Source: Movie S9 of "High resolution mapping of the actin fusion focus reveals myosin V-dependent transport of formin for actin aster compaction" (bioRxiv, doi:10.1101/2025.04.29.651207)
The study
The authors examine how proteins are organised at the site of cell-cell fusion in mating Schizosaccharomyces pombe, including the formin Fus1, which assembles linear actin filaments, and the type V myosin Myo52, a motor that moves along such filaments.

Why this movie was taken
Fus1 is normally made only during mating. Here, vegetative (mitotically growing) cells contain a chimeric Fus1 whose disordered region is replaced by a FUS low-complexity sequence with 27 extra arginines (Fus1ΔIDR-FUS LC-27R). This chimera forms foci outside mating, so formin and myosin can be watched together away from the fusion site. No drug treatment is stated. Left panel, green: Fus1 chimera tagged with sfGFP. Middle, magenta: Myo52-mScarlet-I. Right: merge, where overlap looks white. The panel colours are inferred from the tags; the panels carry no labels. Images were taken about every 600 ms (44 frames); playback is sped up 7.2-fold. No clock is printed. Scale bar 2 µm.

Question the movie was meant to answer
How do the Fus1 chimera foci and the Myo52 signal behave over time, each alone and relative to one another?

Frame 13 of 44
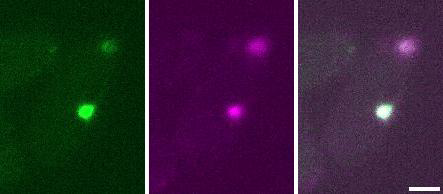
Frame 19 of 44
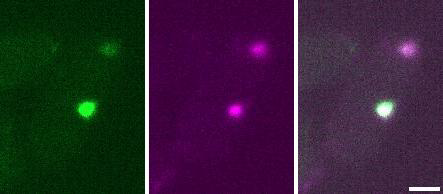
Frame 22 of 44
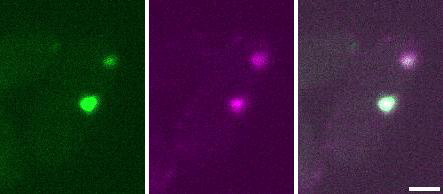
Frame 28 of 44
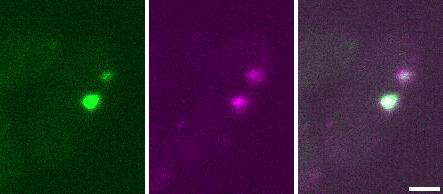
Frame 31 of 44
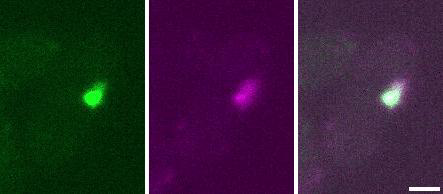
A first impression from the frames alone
Two formin clusters approach each other from both sides and join, away from any mating site. Frames: after about 10 s almost in place at about 4.6 µm apart, the Fus1-rich focus moves toward the polar one while the polar one moves inward. Each keeps its Myo52, and they touch at frames 30-31. Cell outlines stay still. Knowledge: Fus1 elongates filaments from barbed ends and Myo52 walks toward barbed ends, so motors on one cluster can in principle reel in filaments held by the other. Inference: this resembles a search-capture-pull mechanism that could assemble a single focus without any contact-site cue. Mutual motion is harder to explain by one pre-existing cable, but actin is unlabelled and this is one event.

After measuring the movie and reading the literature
Two formin clusters move together and merge
In a non-mating yeast cell, two clusters of an actin-building protein, each carrying a motor protein, move toward each other over about 9 seconds and become one; the paper already shows this very cell in its Figure 5E as convergent movement.

Not testable with these movies, and decisive: whether convergence of pairs needs Myo52 or actin, where the filaments come from, and whether approaches outnumber departures in unselected cells. The test I could run for reciprocal pulling, step coupling, is not significant in 0 of 4 tracked pairs reaching p < 0.05, with little power.

The observation stands. One pair in one vegetative cell rests 4.4-4.6 µm apart for about 10 s, closes to 1.06 µm by frame 30, and is one body from about frame 34. The small polar focus moves about 2.4 µm and the large one about 0.9 µm, with both channels agreeing. Drift is at most 0.3 pixel. Depth was not followed.

The reader's mechanism is only partly supported. Unequal displacement fits a pull between bodies of different drag. But from frames 24 to 28 the large focus stands still while the small one comes 0.5 µm nearer. Independent travel along cables that meet explains the movie at least as well. In Movie S4 a focus with no visible Fus1 partner runs at about 0.6-0.9 µm/s. In Movie S5 one small focus moves in and then back away from a large one, and another heads for a mid-cell Myo52 site (by eye). Movie S6 shows one Fus1 dot on a LifeAct cable, and in S8 Myo52 dots run past Fus1 foci. The reader's refutation test, directed runs without partner preference, is therefore partly met.

Convergence repeats in 4 of 4 Movie S10 cells by eye, but those cells were chosen to show it. Of three tracked, one is clearly two-sided (1.36 and 3.29 µm), one mostly one-sided (0.41 and 4.16 µm) and one unclear until contact.

The finding is in the source paper. Figure 5E is this cell, with a kymograph of both converging tracks. The text reports convergent movements and apparent fusion of two foci and infers that actin-based movement aids clustering. Figure 7 draws Myo52 carrying one Fus1 along a filament made by another. Latrunculin A abolishes long-range tracks, Myo52 depletion strongly reduces them, and the FH2 mutant has few but also loses Myo52. for3 deletion was examined only at mating foci. Outside the paper, search-capture-pull was reconstituted with Cdc12 and Myo2 beads, several times slower.

What remains new is small: a measured, unequal and interrupted sharing of movement in a published event, which argues slightly against reciprocal pulling.

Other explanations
(1) Reciprocal pulling on shared filaments (search-capture-pull), about 25-30%. For: both sides move, and the brighter focus moves less; S10 cell 1 is also two-sided (1.36 and 3.29 µm). Against: the large focus pauses while the other moves 0.5 µm; coupling is not significant in any of 4 pairs; S10 cell 2 is mostly one-sided (0.41 and 4.16 µm), though an anchored partner could explain that.
(2) Independent transport on cables that happen to meet, including antiparallel For3 or Cdc12 cables, about 45%. For: a focus without a visible Fus1 partner runs at about 0.6-0.9 µm/s in Movie S4; in Movie S5, one small focus moves in and then back away from a large focus, and another runs to a mid-cell or septal Myo52 site; a Fus1 dot travels along a cable; Myo52 dots run past Fus1 foci in S8. Against: repeated meetings, but no denominator.
(3) Pushing by the foci's own actin polymerisation, about 10%; the paper leaves this open for residual runs.
(4) Diffusion or condensate attraction over distance, about 3%; plausible only for the final fusion.
(5) Drift or projection illusion, under 3% for the approach; overlap in depth rather than true fusion is not excluded, though one body persists to frame 44.

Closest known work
Nearest: source preprint 10.1101/2025.04.29.651207 (opened): same cell, same event, nearly the same interpretation. Left as new: only my measurement of unequal, paused, uncoupled displacement, which weakens the reciprocal reading.
PMC5614989 (passages opened): Search-Capture-Pull reconstituted with formin Cdc12 and myosin-II Myo2 beads coalescing at 93 nm/s; nodes in vivo 30 nm/s. Same logic; different formin, motor and site, and several times slower.
PMC9671092 (passages opened): Fus1 expressed in mitotic cells makes a Myo52-recruiting focus away from mating; no pair convergence in the passages read.
PMC5409535 (passages opened): transient multiple Myo52 dots coalesce into one fusion focus in mating, needing Rng8/9; different context and proposed crosslinking.

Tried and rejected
Drift and duplicate frames as causes: rejected. Step coupling as a test of reciprocal pulling: S9 p = 0.07 and 0.16; S10 cells p = 0.07, 0.07, 0.46 (14-26 steps, one-sided); low power, so it neither proves nor excludes. Brightness conservation on merging: green sum 59,000 to 72,000, magenta 39,000 to 44,000; uninterpretable because of saturation and focus change. Automatic S10 kymographs failed for cells 1 and 4 (panel border included); cell 1 was re-tracked, cell 4 judged by eye. S10 seeds were set by hand, and centroids near contact are biased by overlap. S5 was judged by eye, not tracked. Not possible here: labelled actin with foci pairs, depth, Myo52 loss, LatA, for3Δ or K1112A on pairs, and an unselected count of approaches versus departures.

